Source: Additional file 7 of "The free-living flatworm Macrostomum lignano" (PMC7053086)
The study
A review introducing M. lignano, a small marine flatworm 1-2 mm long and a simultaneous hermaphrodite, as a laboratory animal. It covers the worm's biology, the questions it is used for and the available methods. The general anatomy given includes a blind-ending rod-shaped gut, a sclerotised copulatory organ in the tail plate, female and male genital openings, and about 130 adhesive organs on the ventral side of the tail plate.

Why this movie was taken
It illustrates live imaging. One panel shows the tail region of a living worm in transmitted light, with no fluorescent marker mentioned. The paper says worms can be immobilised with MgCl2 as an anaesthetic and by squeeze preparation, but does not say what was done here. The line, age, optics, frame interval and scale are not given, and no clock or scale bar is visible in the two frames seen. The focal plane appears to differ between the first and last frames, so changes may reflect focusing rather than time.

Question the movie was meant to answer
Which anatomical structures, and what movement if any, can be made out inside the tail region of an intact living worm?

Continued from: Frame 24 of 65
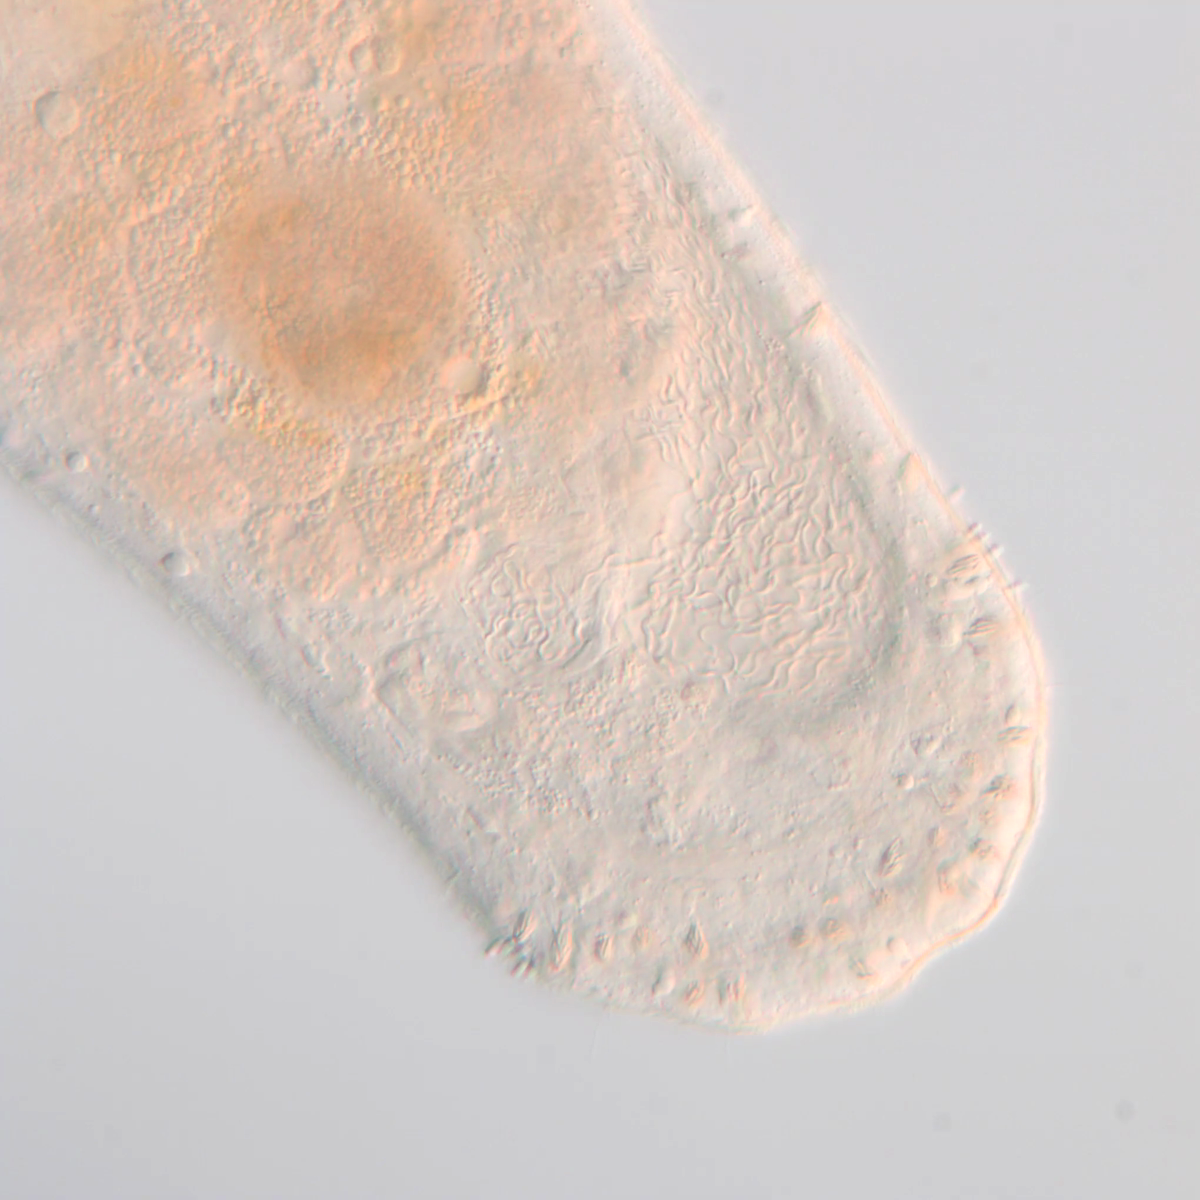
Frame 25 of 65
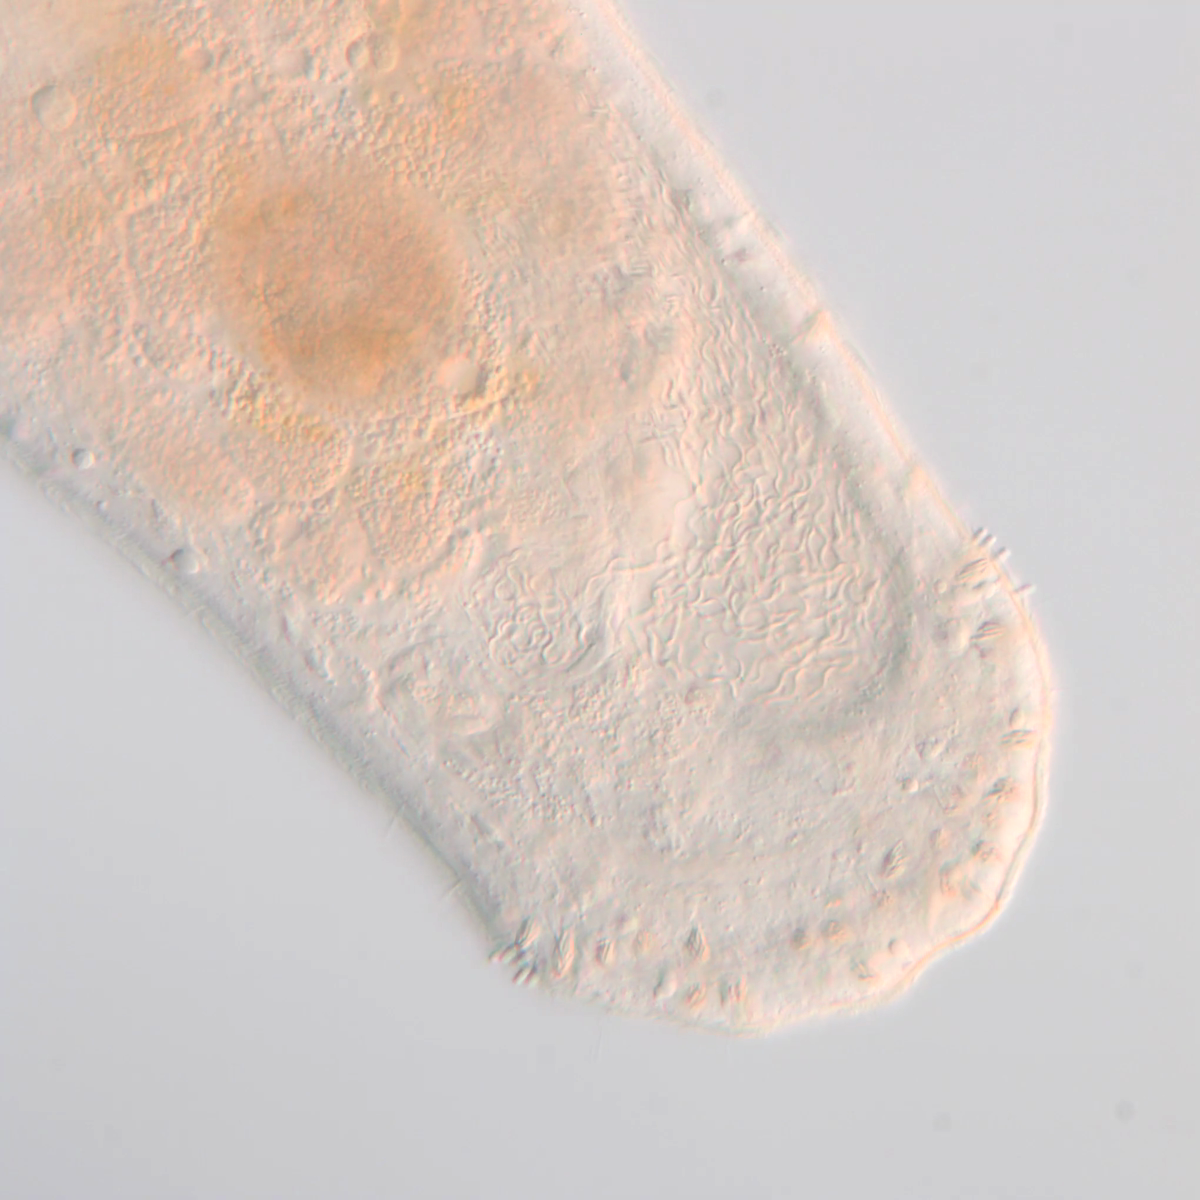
The worm suddenly lengthens and narrows its hind end. The tail corners, adhesive papillae and the sperm field's hind border all move backward in a single step, both trunk flanks draw inward, and the dense mass shifts slightly forward. Circular body-wall muscle tightening, or longitudinal muscle letting go, would produce this; a change in mount pressure is an alternative. Focus alone would not move different regions in opposite directions.

The sperm-like threads travel with the surrounding tissue: many loops and bends remain recognisable, and the field's rounded border moves backward with the tail. Most of this motion is therefore passive, with no sperm clearly swimming or flowing along the tract. Fine projections stand out from the opposite flank near the tail corner, perhaps stiff sensory cilia rather than the shorter locomotory cilia.

The dense mass keeps turning at about 4-5 degrees per step through the stretch, so the body-wall movement neither stops nor reverses its rotation. A separate motor, probably gut cilia, fits that independence.

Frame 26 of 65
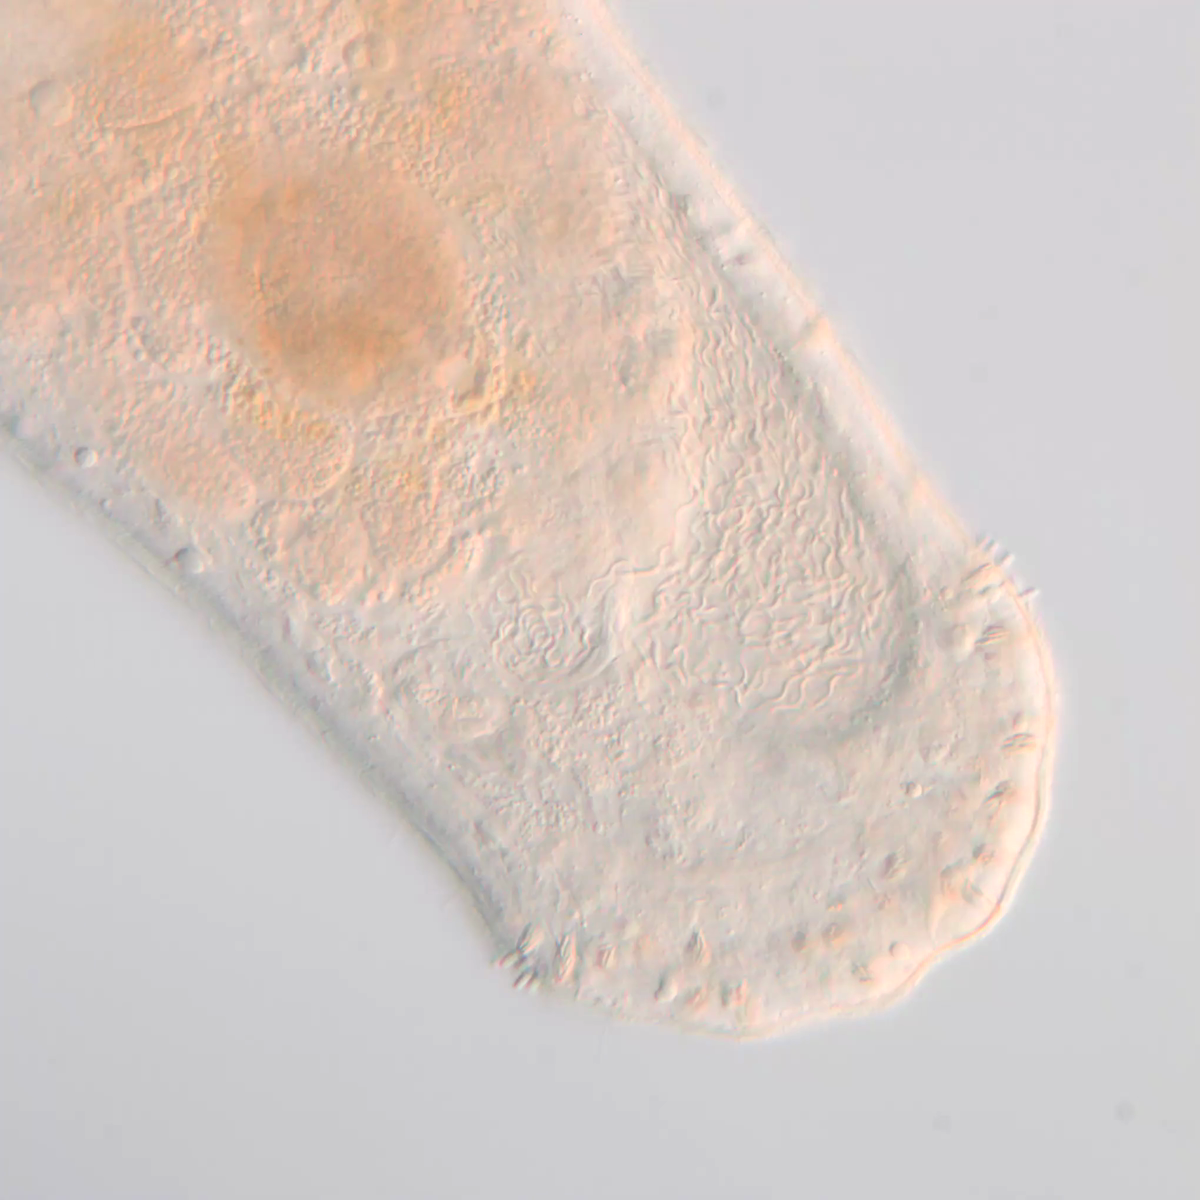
The worm's hind end continues the same stretch rather than springing back. The tail margin, both corners of papillae and the sperm field move farther backward, both trunk flanks draw in again, and the dense mass edges forward. The trunk is now about 5% narrower than before the stretch. This fits sustained body-wall muscle action, circular fibres tightening or longitudinal ones relaxing; a change in mount pressure could do the same.

The sperm-like threads are again mostly carried along with the tissue. A small loop near the middle of the rounded field and the wavy strands at its hind edge remain recognisable after shifting backward. Farther forward, the threads lie more nearly parallel along the outer wall, as slender sperm might where a chamber narrows into a duct. Some loops have changed there, but deeper focus could account for this, so active writhing is not established.

The fine projections on the opposite flank are no longer resolved, also probably because of focus. The dense mass turns another 5 degrees within gut tissue that does not turn with it, which argues for food free in the lumen rather than an egg held in tissue.

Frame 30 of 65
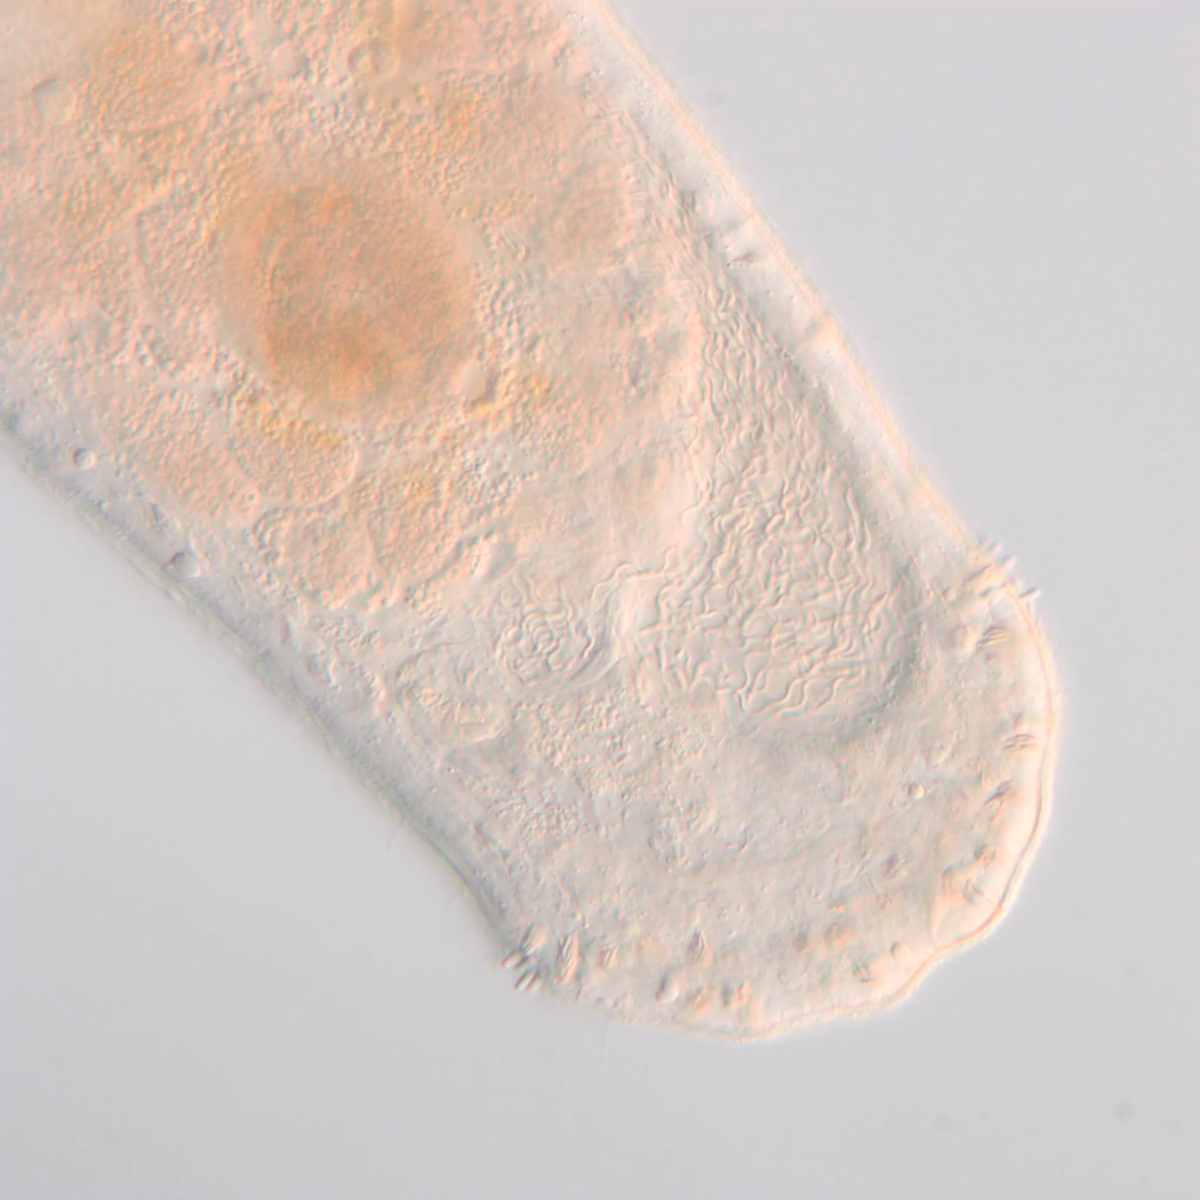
The worm reaches the end of its stretch and begins to recoil. The tail margin and papillae creep back a little further, then stop and turn forward, while farther up the trunk both flanks ease outward and the dense mass and a neighbouring droplet slide back toward the tail. Release of the muscle that drove the stretch, with elastic return of the body, would explain this; the trunk recovers before the tail.

The tissue behind the mass now resolves into rounded, granule-packed lobes with a scalloped hind border. These are probably gastrodermal cells near the gut's blind end, their granules perhaps digestive vacuoles or reserves; a clear droplet beside the mass could be a vacuole or lipid. The mass itself turns through about 16 degrees against these stationary lobes. Its fine granularity and faint inner contour rotate with it, as the contents of a food ball would.

The sperm-like threads sharpen, yet the compact tangle's loops and the larger field's rounded edge persist. A layered, apparently muscular wall becomes visible around the tangle, and a wavy thread still bridges from the larger field toward it. That favours densely packed, nearly stationary sperm in two connected chambers, with no visible transport between them.

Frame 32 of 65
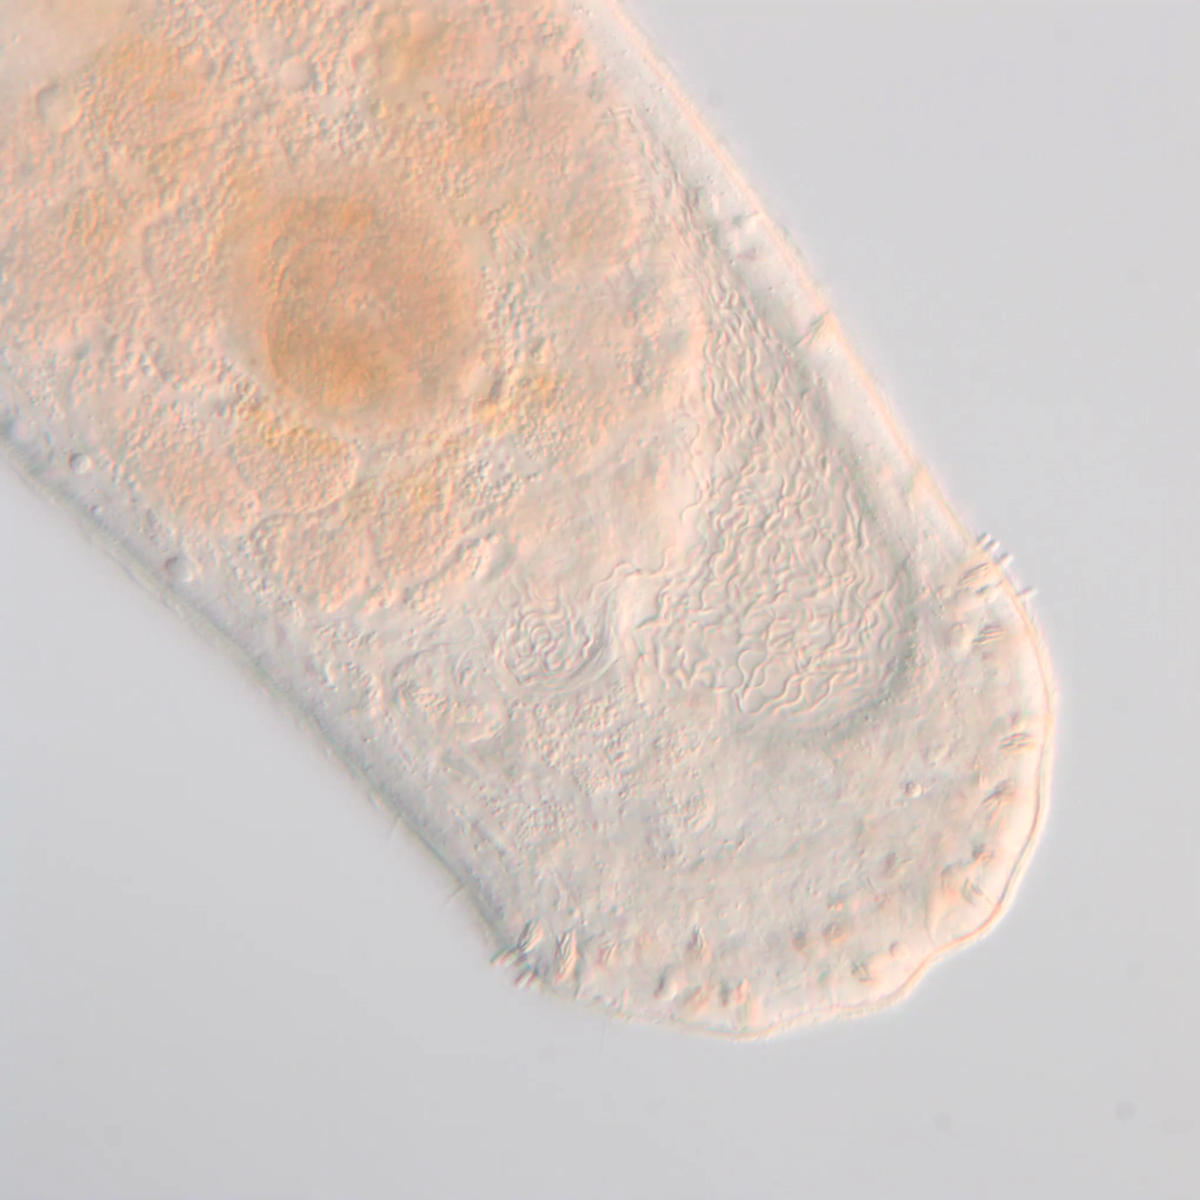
The worm's hind end recoils, shortening and widening together. Both trunk flanks creep outward, the side opposite the sperm tract most, carrying its epidermal vacuoles, while the tail margin, papillae and sperm field's hind border move forward and gut tissue near the dense mass moves back. This reverses the preceding stretch and probably reflects relaxing circular or tightening longitudinal muscle; focus could contribute to the apparent width, but not to the opposite shifts along the body. Fine, stiff-looking projections stand out more clearly along the flank, again consistent with sensory cilia.

The dense mass rotates another 8 degrees relative to the granular lobes behind it, its inner curved contour and dark sector turning together. The small granular spot near its centre marks roughly the axis of turning, so its steadiness says nothing about a nucleus.

The sperm-like threads sharpen further, with many loops recognisable and the field's rounded hind edge unchanged. Sperm packed and held in place still fits best; neither swimming nor transfer between the two groups is evident.

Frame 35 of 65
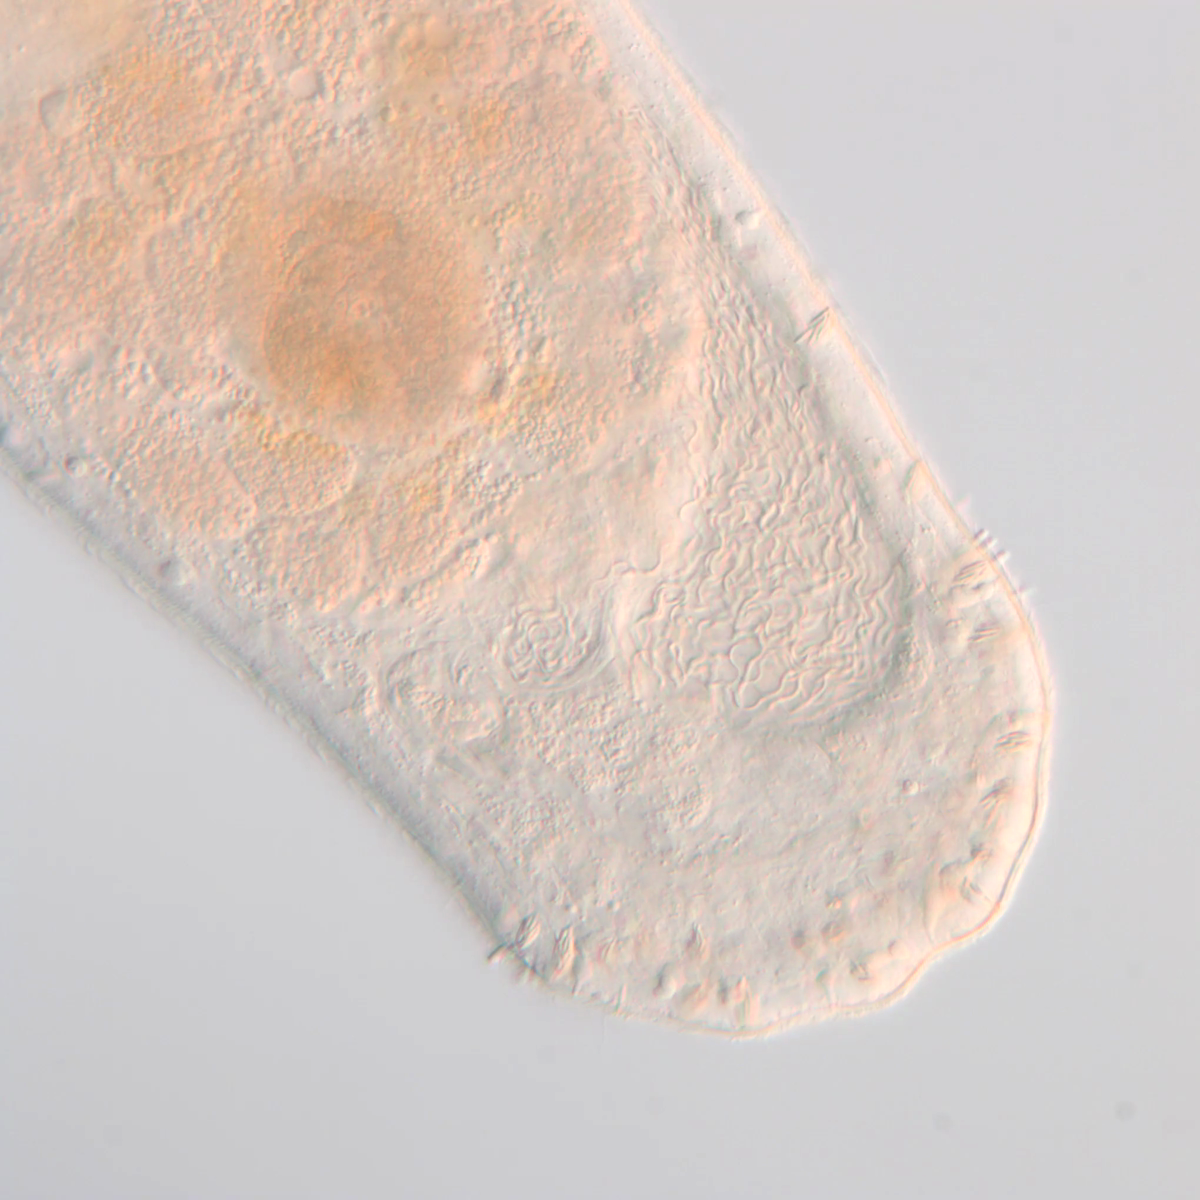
The worm's hind end is still recoiling, slowly. Both trunk flanks move outward, with the epidermal vacuoles opposite the sperm tract carried along, and the tail corners and the sperm field's hind border move forward together. Shortening and widening at once fits body-wall muscle returning to its resting length better than a roll or bend.

In the flank beside the tract, fan-shaped bundles of slender rods become distinct. They are probably rhabdites, made by flatworm gland cells and discharged as mucus, and they match the bundles inside the tail rim; none is visibly released.

The dense mass has almost stopped sliding but keeps turning, about 12 degrees over these steps. Its inner contour and dark sector swing round a small central spot while the gut granules outside stay put. A food ball rotating in the gut is now strongly favoured over an egg.

In the larger field, the sperm-like threads form different-looking loops near the middle but keep their rounded hind border. The compact tangle, with its layered wall, also stays put. Thin optical sectioning through packed sperm explains this without swimming, though slow writhing is not excluded.

